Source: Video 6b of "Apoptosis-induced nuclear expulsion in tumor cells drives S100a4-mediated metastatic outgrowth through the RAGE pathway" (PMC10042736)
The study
The authors treat cultured tumour cells with drugs that trigger cell death, follow their chromatin by time-lapse imaging, and test what the histone-citrullinating enzyme Padi4 and the apoptosis protease caspase-3 do in it.

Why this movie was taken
It is one of four matching movies (6a to 6d) comparing cells with or without Padi4 and with or without caspase-3 knockdown. By file order and caption lettering, this one should be Padi4 wild type with caspase-3 knocked down; nothing printed in the frames confirms the genotype. The cells are EO771-LMB, a highly metastatic mouse mammary tumour line, serum-starved and treated with navitoclax, a BCL-2 inhibitor used to induce apoptosis. Green is H2B-GFP, a tagged histone that marks chromatin. Single panel, one field. The printed clock runs from 00:00 to 11:48 (hr:min) over 60 frames, which works out at about 12 min apart. No scale bar; when the drug was added relative to 00:00 is not stated.

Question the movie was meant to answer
When caspase-3 is reduced, what happens to the chromatin of navitoclax-treated cells over time, in its size, shape and brightness, and in how many cells?

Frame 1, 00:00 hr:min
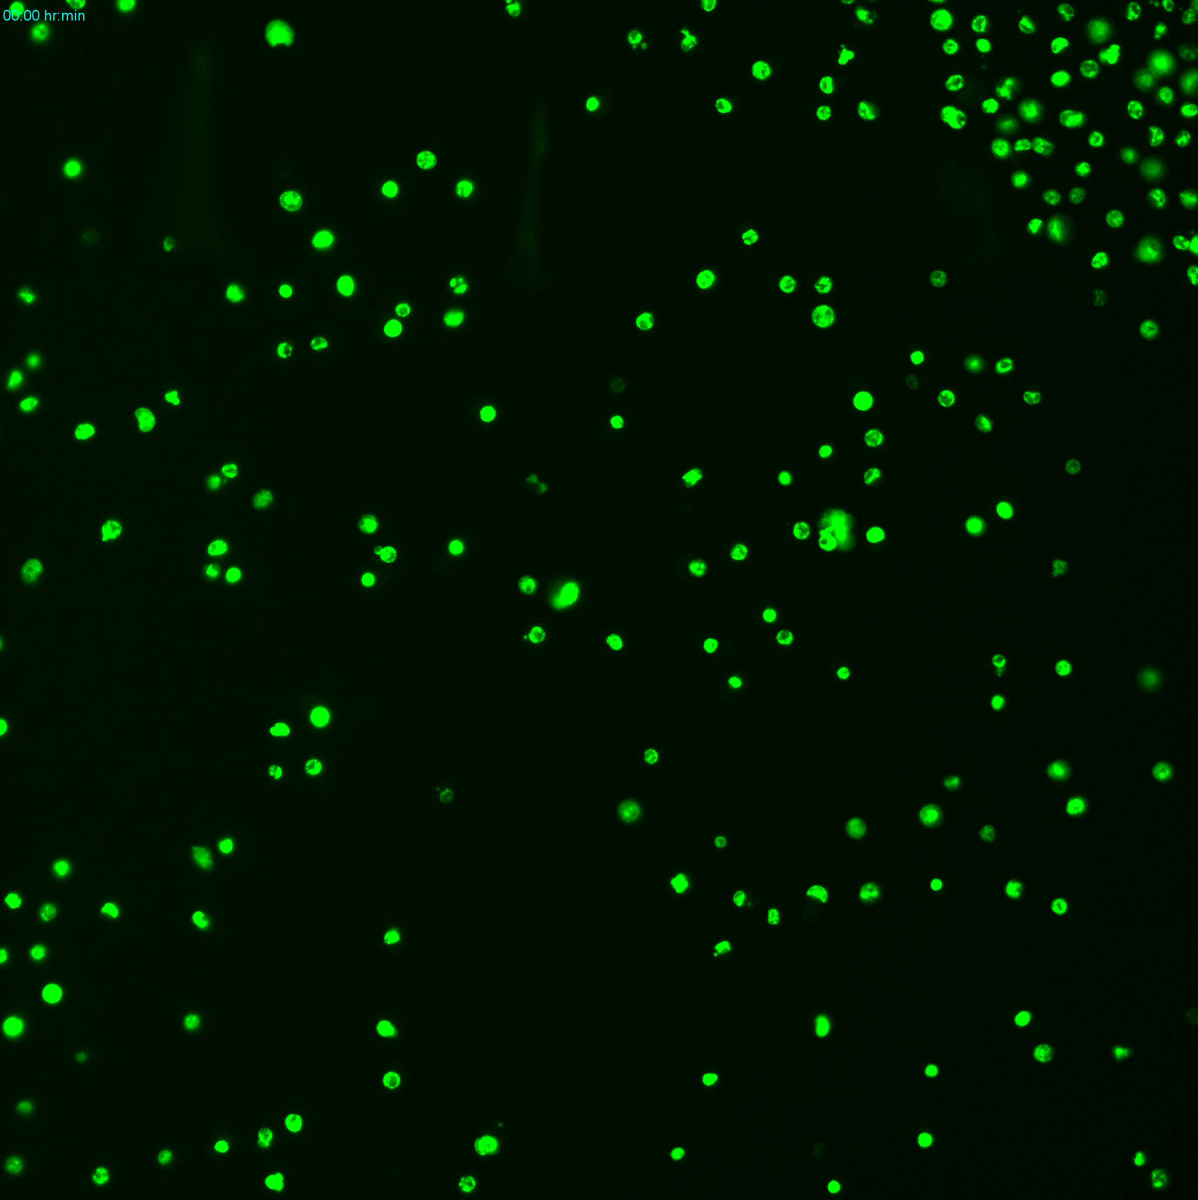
These are mouse mammary tumour cells whose chromatin is reported by H2B-GFP, so we see how histone-bearing DNA is packed but not the plasma membrane or cytoplasm. Pro-survival BCL-2 proteins normally restrain BAX and BAK. Navitoclax removes that restraint, the mitochondria leak cytochrome c, and caspase-9 activates caspase-3, which helps dismantle the nucleus and frees the nuclease CAD to cut DNA. Padi4 converts histone arginines to citrulline, weakening their grip on DNA, so it could loosen chromatin. The experiment asks how much of the dying cell's chromatin remodelling depends on caspase-3, presumably here with Padi4 intact. Knockdown may leave residual enzyme, and caspase-7 could partly substitute.

The population already looks stressed or dying at 00:00, so this is probably not a pre-drug baseline. Many nuclei are small, round and look uniformly bright, as in pyknosis, although the brightest are clipped, which could hide internal texture. Others hold their chromatin in peripheral rims, crescents or clumps around darker interiors, and a few are lobed or have small fragments beside them. A minority are dim, perhaps from low reporter expression or histone loss. Most chromatin remains confined to discrete bodies. One diffuse cloud beside a compact nucleus, right of centre, could be released chromatin, but overlapping out-of-focus nuclei would look similar; later frames must decide.

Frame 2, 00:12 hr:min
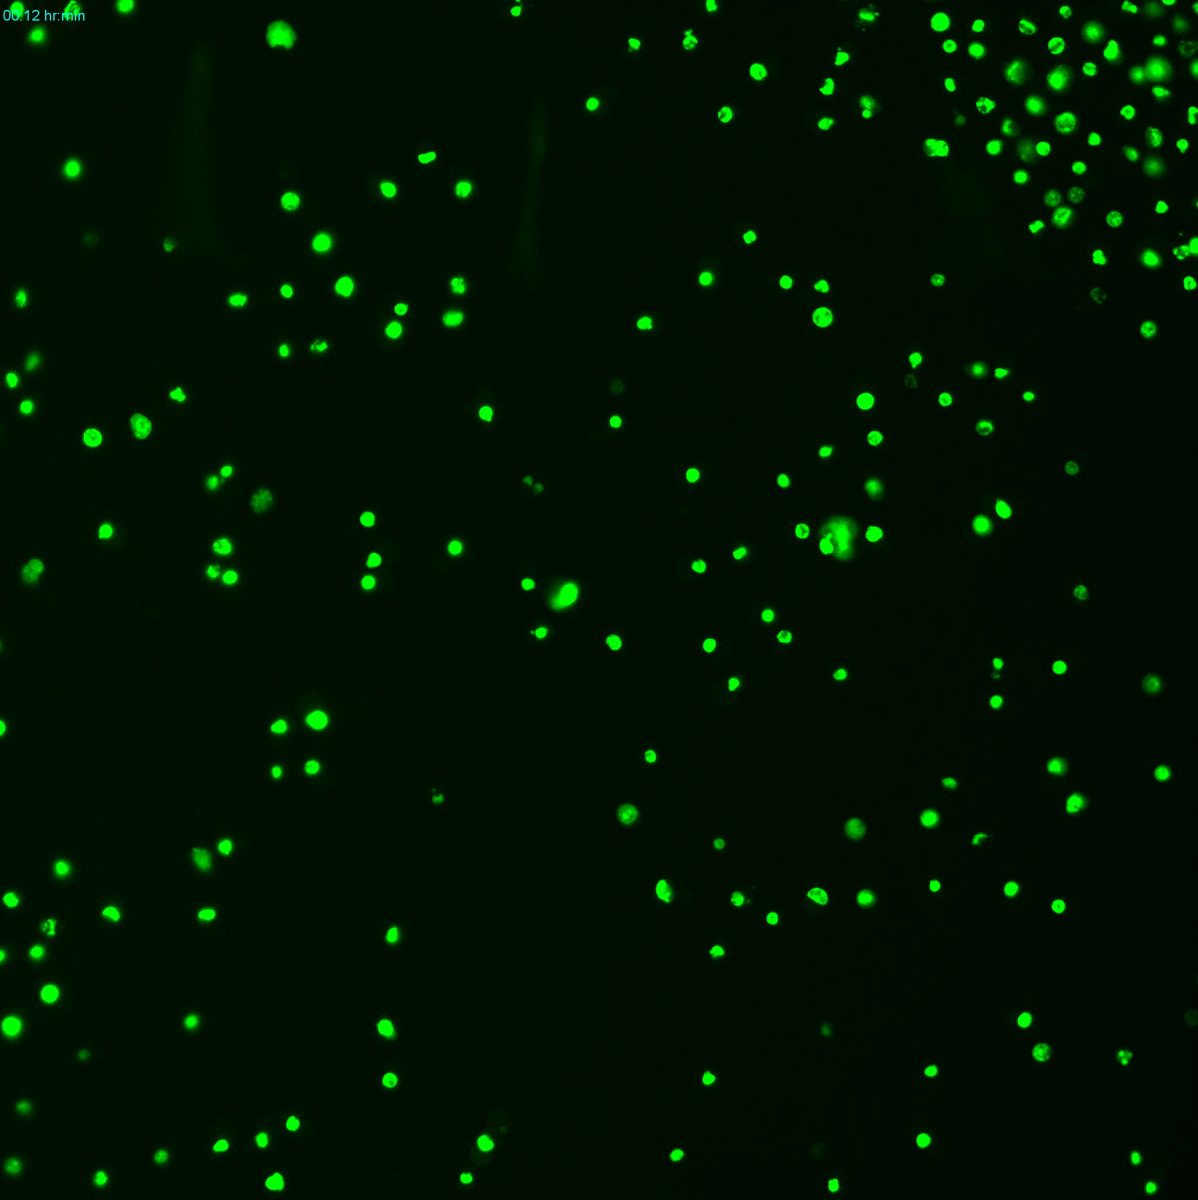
Many cells have compacted their chromatin within 12 minutes. Several nuclei whose H2B-GFP formed rims and clumps around dark spaces are now smaller, more uniform and brighter, including the neighbouring pair above the large round nucleus right of centre and several nuclei below the dense group. The rim-and-clump pattern was therefore, in these cells, a state that could still condense rather than an endpoint.

Signal packed into less area fits histone concentration rather than new H2B. Loss of nuclear volume, perhaps with residual caspase-3 or other effectors, could drive this, but so many cells changing together also suggests a shared osmotic or temperature shift. Refocusing may contribute, although the large round nucleus and some others keep their internal texture, so the response is uneven.

One dim nucleus at lower centre-left now appears as small pieces, possibly fragmentation. The diffuse cloud persists without clear expansion, so widespread chromatin release is not evident yet.

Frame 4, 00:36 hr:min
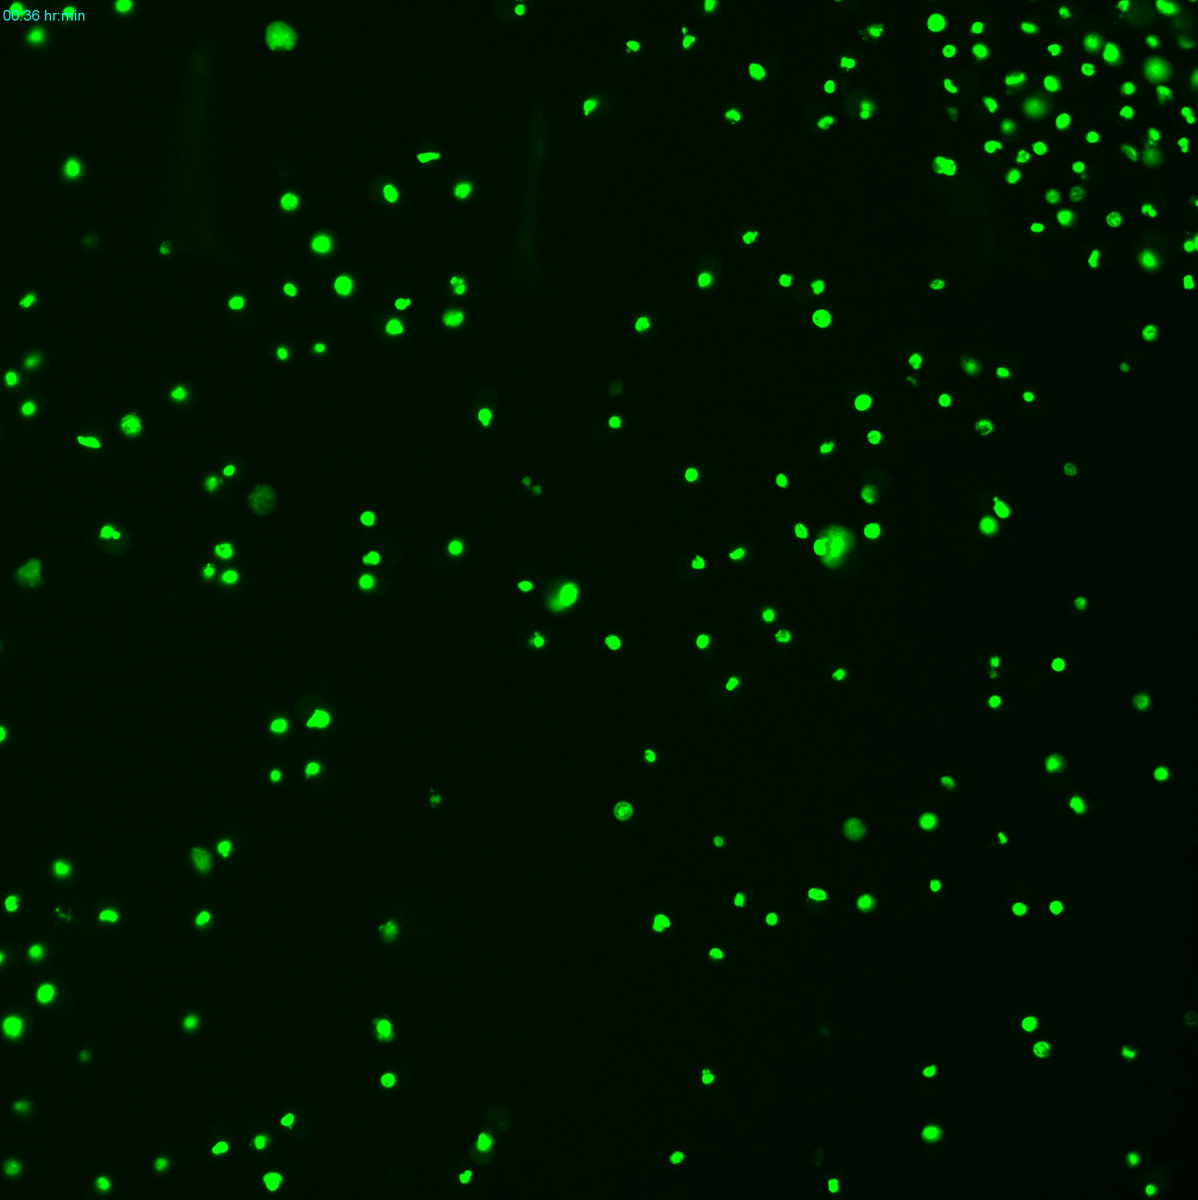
The cells' collapse is slowing after an initial burst. Nearly half of the nuclei shrank by more than a tenth in the first 12 minutes, but only about one in six does so over the next 24, each on its own schedule. A round, textured nucleus toward the left edge flattens into a bright bar by 00:24 and stays that way, and another, at lower centre, loses its rim-and-clump pattern. The stragglers favour cell-by-cell entry into death, but the early burst means a shared trigger at the start remains possible. A bar could also be a metaphase plate or a flattened nucleus turned edge-on, but no sister chromatin sets separate here. A dim nucleus below the dense group that looks like a bar and then a spot is drifting quickly, so tumbling could explain it.

A few cells go the other way. One compact nucleus at lower left-centre becomes dim, granular and wider between 00:24 and 00:36, and a faint haze fans out beside it at 00:36, so this cell is probably rupturing and spilling histone. A clumped nucleus near the left edge is reduced to faint pieces. Faint, off-centre H2B-GFP haloes beside several compact nuclei may be histone leaking into the cytoplasm or blebs. The diffuse cloud still has not expanded.

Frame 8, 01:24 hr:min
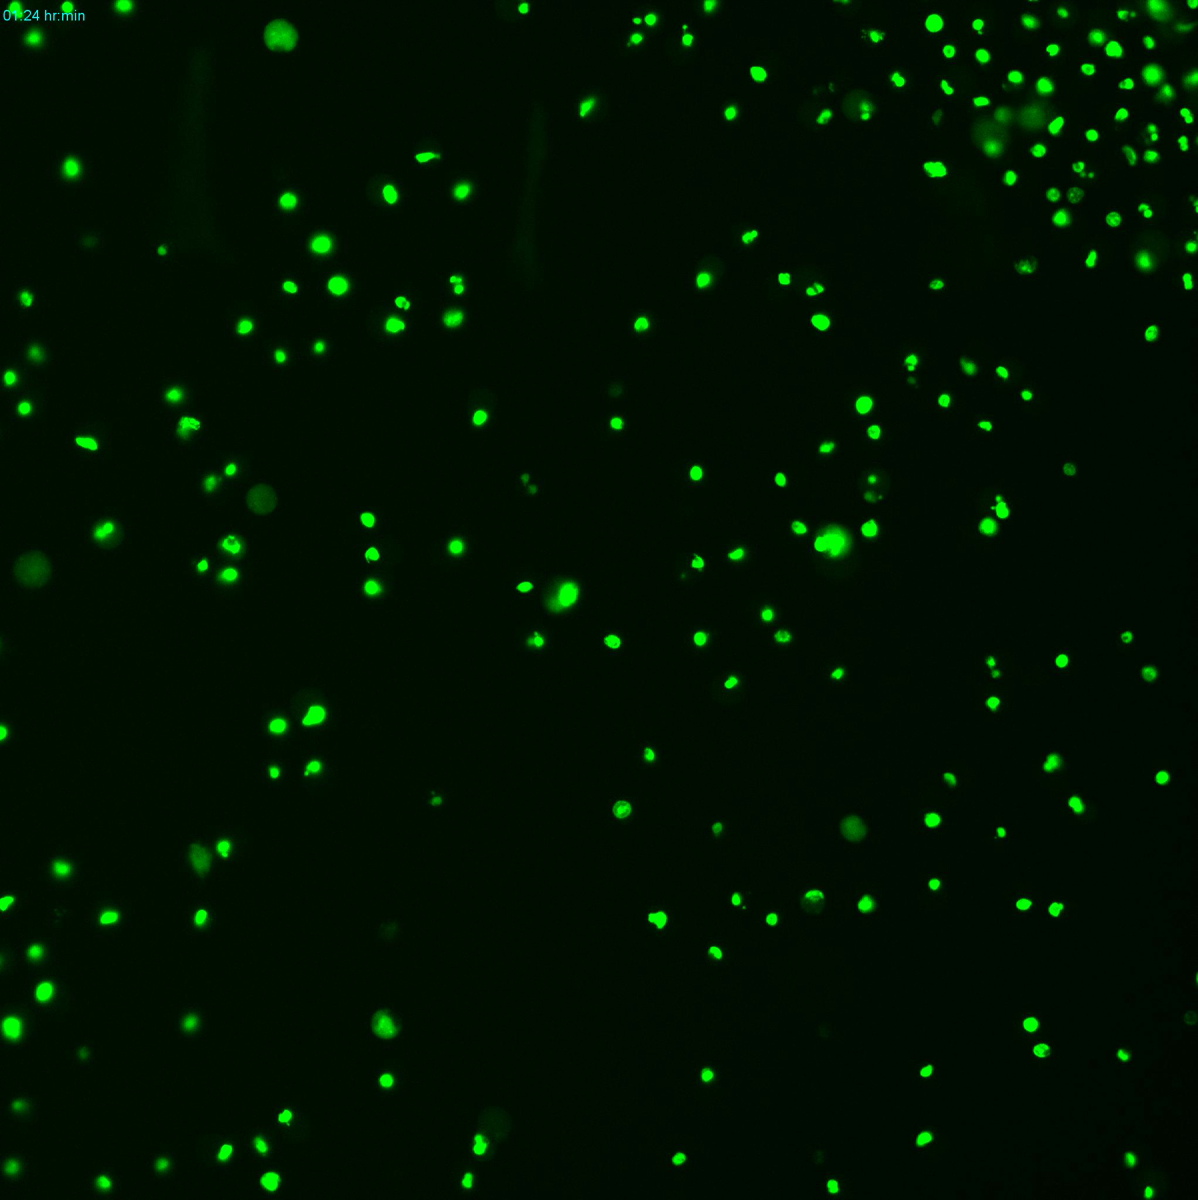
A small subset of dying cells now loosens or loses its chromatin, while most nuclei stay compact. The irregular, granular nucleus near the left edge rounds up by about 01:00 and becomes a wide, dim, smooth disc; another dim, granular nucleus nearby also smooths out. H2B-GFP spreading evenly within a round boundary suggests swelling and decondensation inside an enclosing membrane, though the marker cannot show which one. The lower left-centre nucleus that widened earlier fades almost completely by 01:00 and stays faint, favouring rupture and histone loss over a focus change. In the dense group, a broad haze forms around a bright remnant, although cells overlap there.

Other cells are at mixed stages: one bar-shaped nucleus at lower right-centre becomes a crescent capping a dim round body, and another breaks into pieces within a faint round outline. Padi4-driven histone citrullination could promote loosening, but water entry after membrane failure could too. The fragmentation suggests some apoptotic dismantling persists, perhaps through residual caspase-3 or caspase-7.

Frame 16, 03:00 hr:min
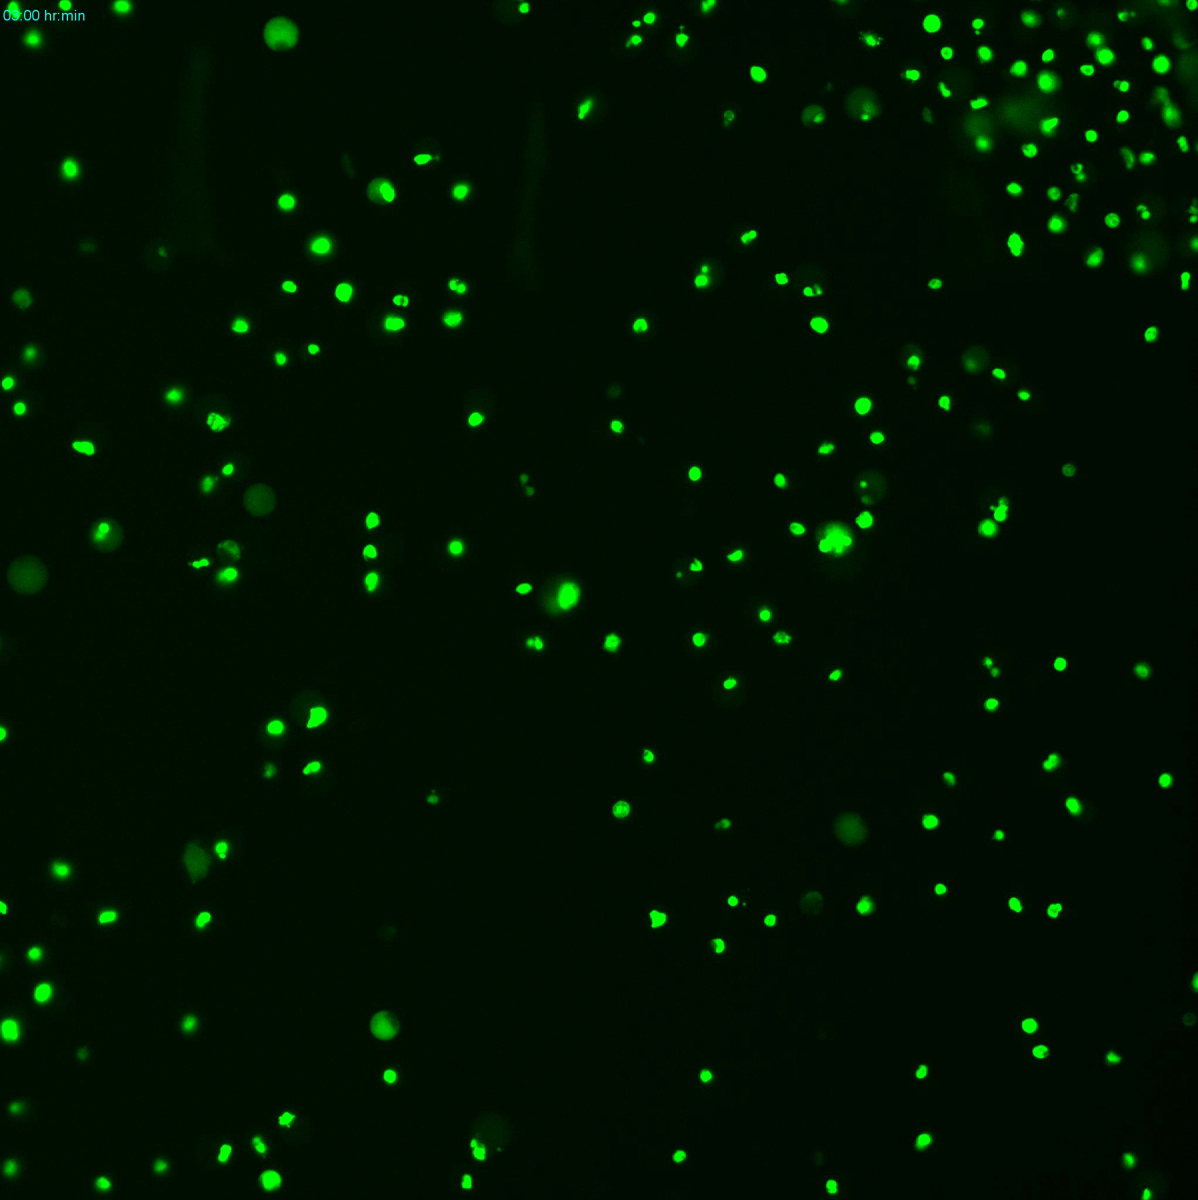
A growing minority of dying cells now lets chromatin spread out of its compact state. In the crescent-capped cell at lower right-centre, the crescent disperses, leaving a dim round body. Beside the dense group, one compact nucleus widens into a disc still holding a bright remnant, and a neighbour's halo broadens similarly. These intermediates suggest a sequence: condensed nucleus, H2B-GFP leaking into a swollen, possibly cell-wide compartment, then a dim disc. Nuclear rupture within a ballooning plasma membrane would fit, as in secondary necrosis, with Padi4 possibly helping histones loosen.

Onset is staggered but local loss can be fast: one compact nucleus right of centre stays bright until about 02:00, then fades to haze within roughly half an hour. Existing discs persist or dim slightly, so dispersed histone can stay contained for hours. The diffuse cloud now surrounds a lobed bright mass without clearly expanding. Most nuclei remain compact, so any caspase-3 effect needs the matched movies.

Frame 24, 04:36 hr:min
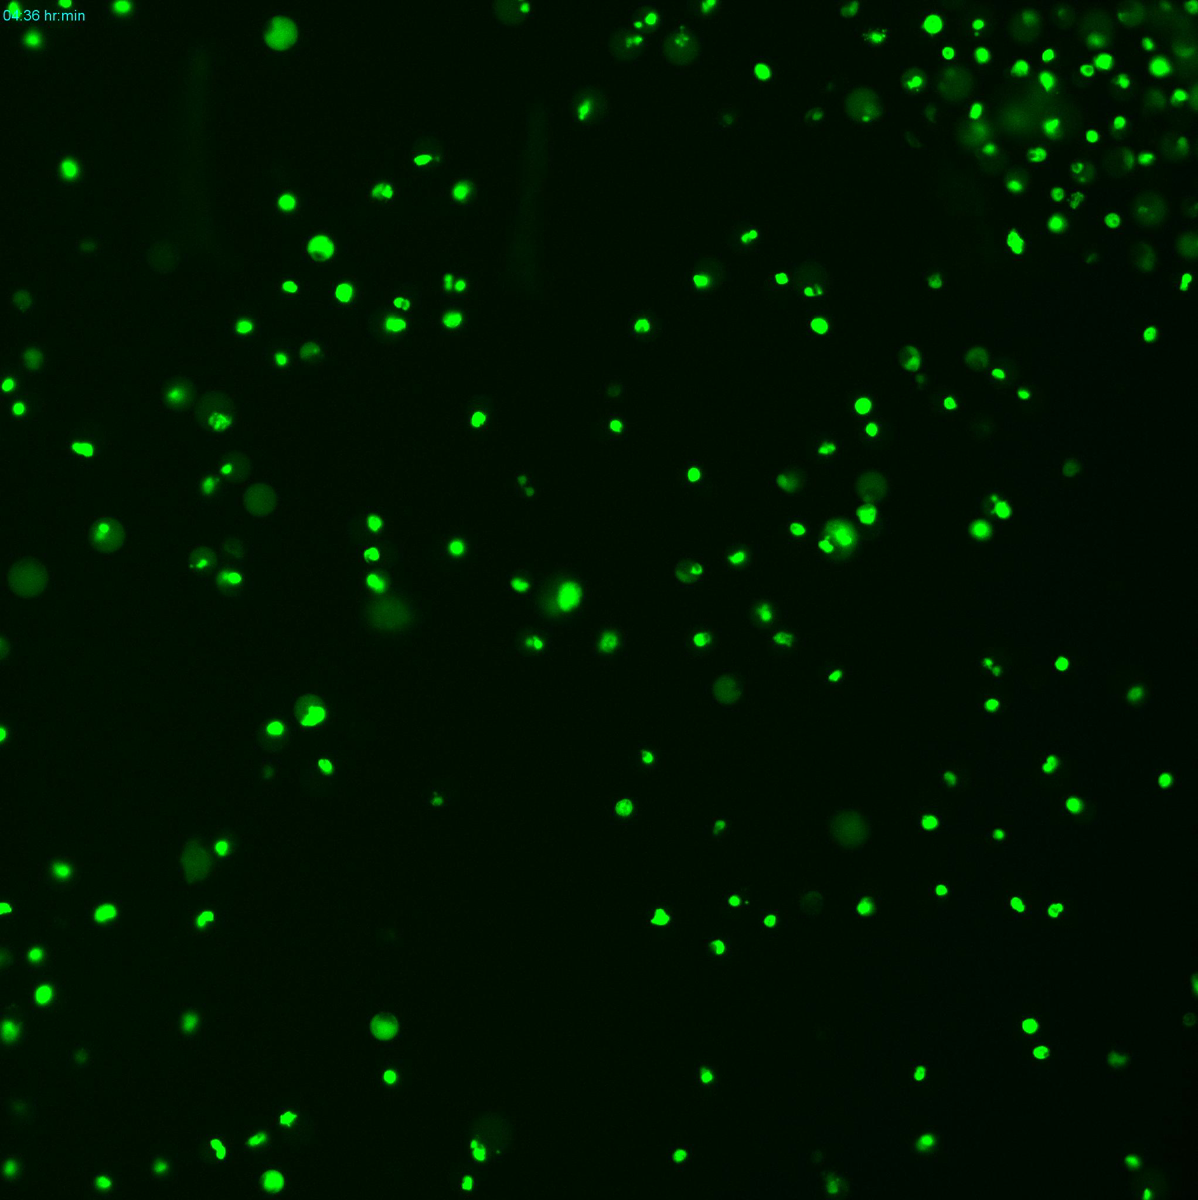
The dying cells now move through histone dispersal in larger numbers, though most nuclei remain condensed. Around many condensed nuclei, H2B-GFP newly fills or brightens a wider, round, often off-centre halo, seen in scattered cells on the left, along the upper edge and across the dense group. This pattern supports nuclear leakage into a swollen cell body whose outer boundary still holds.

Progress varies: below right of centre, a haloed compact nucleus starts to dissolve at about 03:48 and is a smooth, dim disc by about 04:24, while a disc near the left edge keeps its bright remnant throughout. The spotted disc beside the lobed mass has become smooth, so remnants can dissolve later. Padi4 activity, protease digestion or simple swelling could each loosen them.

In one upper-left cell the boundary fails. Its nucleus had dispersed to fill a bright disc, but at 04:24 a faint haze spreads several cell widths around it, and by 04:36 the haze is gone, almost half the cell's signal is lost and a two-lobed remnant is left. Soluble histone probably escaped and diffused away through a ruptured membrane. A separate blurred cloud appears abruptly beside the lowest of three aligned nuclei between 04:24 and 04:36. It may be released chromatin, but that nucleus persists and an out-of-focus cell could drift in.

